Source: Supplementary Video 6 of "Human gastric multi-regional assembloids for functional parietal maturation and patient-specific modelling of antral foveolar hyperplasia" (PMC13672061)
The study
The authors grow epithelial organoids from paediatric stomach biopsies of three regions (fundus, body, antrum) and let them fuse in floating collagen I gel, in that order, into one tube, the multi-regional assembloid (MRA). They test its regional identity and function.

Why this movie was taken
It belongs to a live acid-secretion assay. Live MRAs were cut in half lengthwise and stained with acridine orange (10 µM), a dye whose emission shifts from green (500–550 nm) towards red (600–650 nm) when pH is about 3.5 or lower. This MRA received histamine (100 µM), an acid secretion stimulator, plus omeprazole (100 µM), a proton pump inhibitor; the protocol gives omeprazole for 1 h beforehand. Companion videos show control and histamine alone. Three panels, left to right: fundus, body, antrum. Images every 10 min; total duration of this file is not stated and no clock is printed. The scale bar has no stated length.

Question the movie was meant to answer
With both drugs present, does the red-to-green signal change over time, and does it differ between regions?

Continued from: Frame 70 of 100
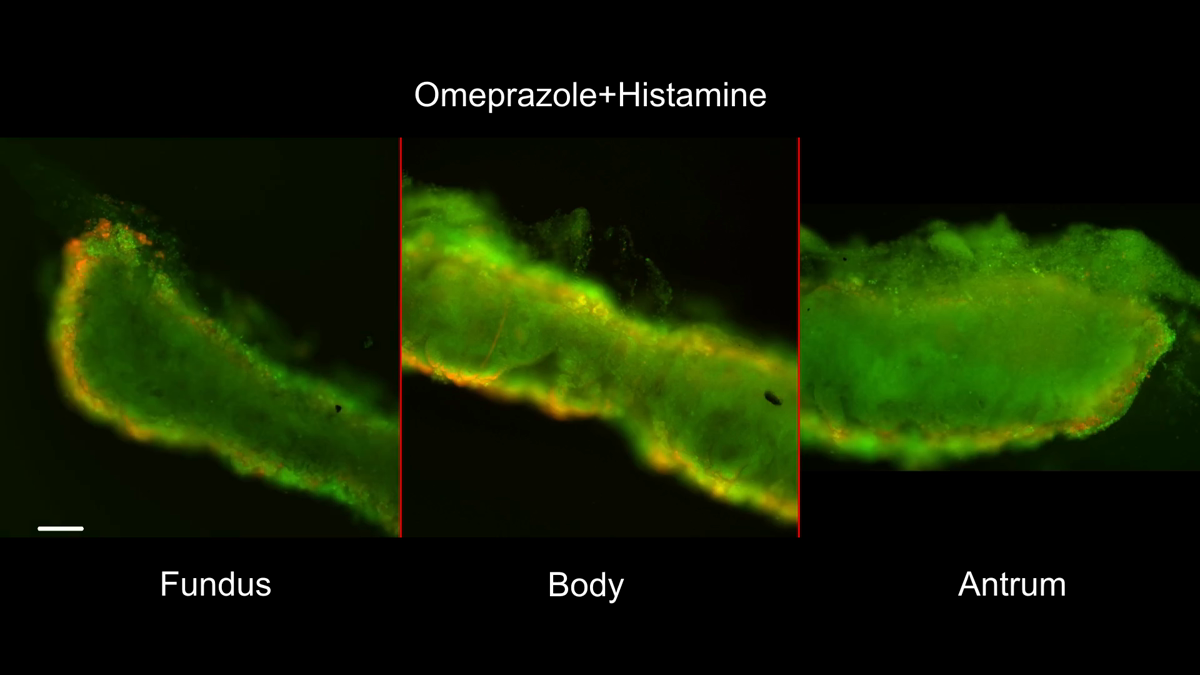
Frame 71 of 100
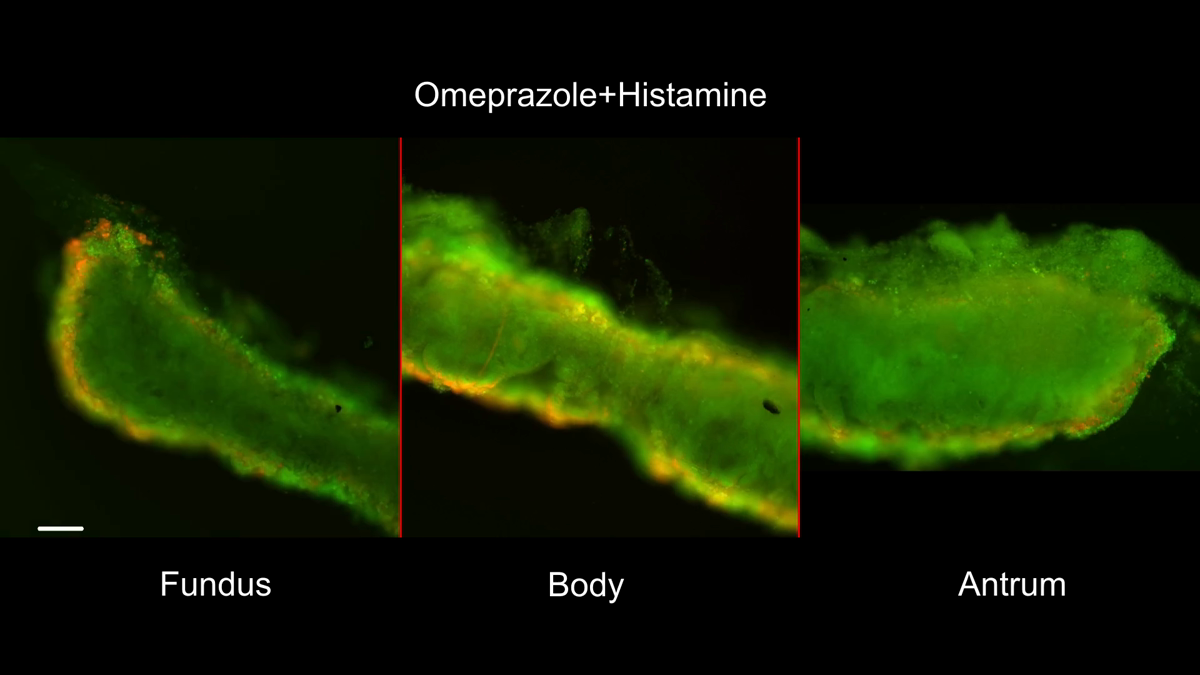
The body segment slips a short way between two successive pictures, and its cells show no new acid response. Its rounded folds, fine strand and bright cell clusters travel together, while the loose cells or debris beside the far margin stay almost exactly in place. Stage re-centring would have carried both, so the tissue itself again moved relative to its surroundings, probably by settling or tilting on a loose support. Contraction remains unlikely without muscle.

The acid-shifted stretches of both rims move with the tissue and keep their balance of emission, so their dye is still held at the tissue edge, whether in lysosomes, damaged cells or residual acid pockets. No acid-shifted emission spreads into the wall or the fluid. With so little change in focus, this is the body's cleanest comparison so far, and it shows no rise. That is compatible with pump block, or with few responsive parietal cells.

The fundus and antrum have no new picture here.

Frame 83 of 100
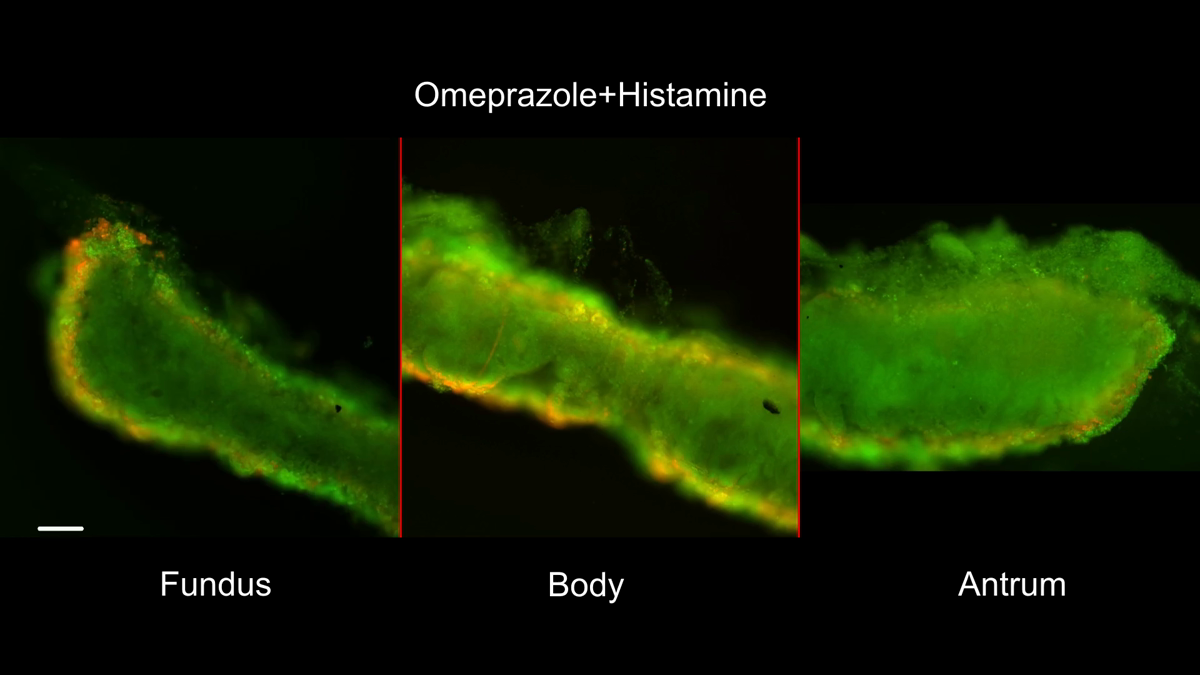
The epithelium shows no new acid secretion: the antrum pivots slightly, the fundus loses a little acid-shifted emission, and the body has no new picture. The antral end nearer the body swings a short way, while its rounded end barely moves. The wall and ragged edge turn together, so the loose segment probably settled again. Its acid-shifted clusters keep their places in the tissue, and their balance hardly changes.

In the fundus, the surrounding fluid darkens in both bands, while the wall keeps its non-acid emission and loses acid-shifted emission by no more than the fluid does. A lower background or display level explains this better than any change in pumping. A blurred lobe becomes clearer outside the outer margin near the tip. It emits mostly in the non-acid band, so it is probably out-of-focus tissue or debris, not secreted acid. The acid-shifted rim, now broad and grainy with cell-sized bodies, and the tip clusters persist without spreading inward.

The absence of a rise in the fundus remains compatible with H+/K+-ATPase block.

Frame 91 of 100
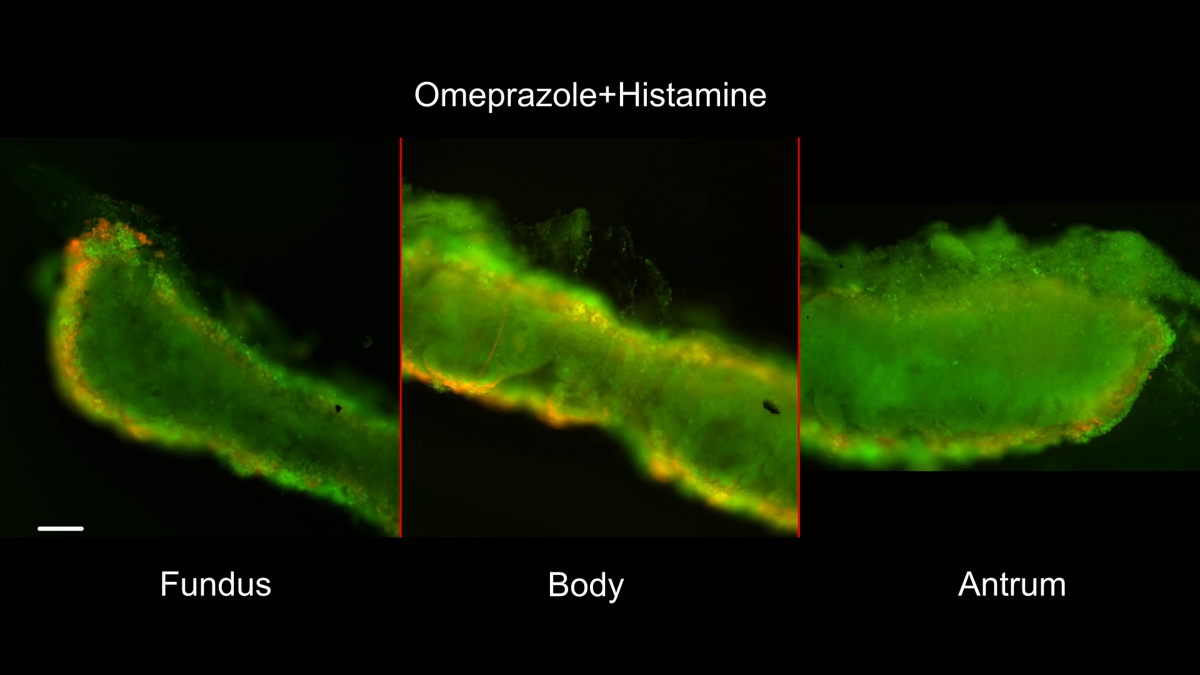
The acid state of the epithelium cannot be followed over this interval, because no region is imaged again: fundus, body and antrum are each held on their latest picture. The fundus's acid-shifted rim and tip clusters, the body's rims and the antrum's spotted edge therefore look steady without having been tested.

This stillness is not a plateau and adds no evidence for pump block. Whether parietal cells were silenced by omeprazole or were too few to respond has to be judged from the changes between real pictures and from the histamine-alone companion.

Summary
In native fundus and body, histamine raises parietal-cell cAMP and brings H+/K+-ATPase to the secretory membrane; omeprazole blocks the pump. Here no wave of acid-shifted emission enters the fundus or body wall or the fluid.

The file holds few real pictures: seven of the fundus, five of the body and eight of the antrum, each held for many frames. At 10 min per picture, with none left out, they span about 60, 40 and 70 min, not 16 h. Steps are gaps between pictures, still stretches are repeats, and nothing new appears after frame 83.

The fundus loses acid-shifted emission early (frame 9), then shows no sustained rise; its later changes largely follow the background. The body wall looks less acid-shifted once it tilts and brightens (frame 11), then keeps its balance. The antrum becomes more acid-shifted, most at frame 33, and partly falls back by frames 70–83. Fundus and antral margins grow broad, grainy and spotted with cell-sized bodies. The body moves at frames 11, 31, 51 and 71, and the antrum turns by about 15 degrees in total.

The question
The movie answers in part. The displayed acid-to-non-acid ratio does change, but not as parietal secretion predicts. In the wall interior it goes from 0.52 to 0.36 in the fundus, from 0.76 to 0.62 in the body, and in the antrum from 0.35 to nearly 0.5 and back to 0.40. Fundus and body margins widen or brighten but become less acid-shifted on average. The region with fewest expected parietal cells is the only one to rise.

The companions help. With histamine alone, the whole-tissue ratio in the fundus rises from 0.51 to about 0.77 over the first three to four pictures and stays there. The body rises from 0.59 to 0.83 at once and later falls as non-acid emission grows, and the antrum rises only briefly to 0.63. The untreated control fundus ends where it began (about 0.65), though its body also rises and partly falls back. The lack of a fundus rise here is therefore what omeprazole block predicts. Each condition is one assembloid, the first histamine picture is darker, and focus, movement and background differ, so this supports block without proving it.

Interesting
1. Acid-shifted dye stays at tissue edges despite omeprazole and moves with the body (frames 70–71). Acridine orange concentrated in lysosomes shifts its emission as dimers, giving a punctate pattern (PMC10459729), and parietal cells also have an H+-ATPase that still moves protons under omeprazole (PMC6920182). Attachment to tissue is fairly certain; the compartment is a guess. Test with bafilomycin, LAMP1 and H+/K+-ATPase staining.

2. Smooth margins become grainy, with rounded cell-sized bodies and acid-shifted spots, in the fundus from about frame 37 and the antrum by frames 58–70. The untreated control's fundus and antrum do the same, so neither drug is needed. Cut injury, cell loosening or light damage to dye-loaded lysosomes, known from other cells (PMC10459729), could explain it, as could focus. Test with less light, no dye, z-stacks and a caspase-3/7 reporter.

3. The body slides past loose strands that stay still (frames 51 and 71), while the antrum turns the same way at every new picture. Settling is likely; relaxing collagen or cell traction is possible. Test with beads in the gel and blebbistatin.

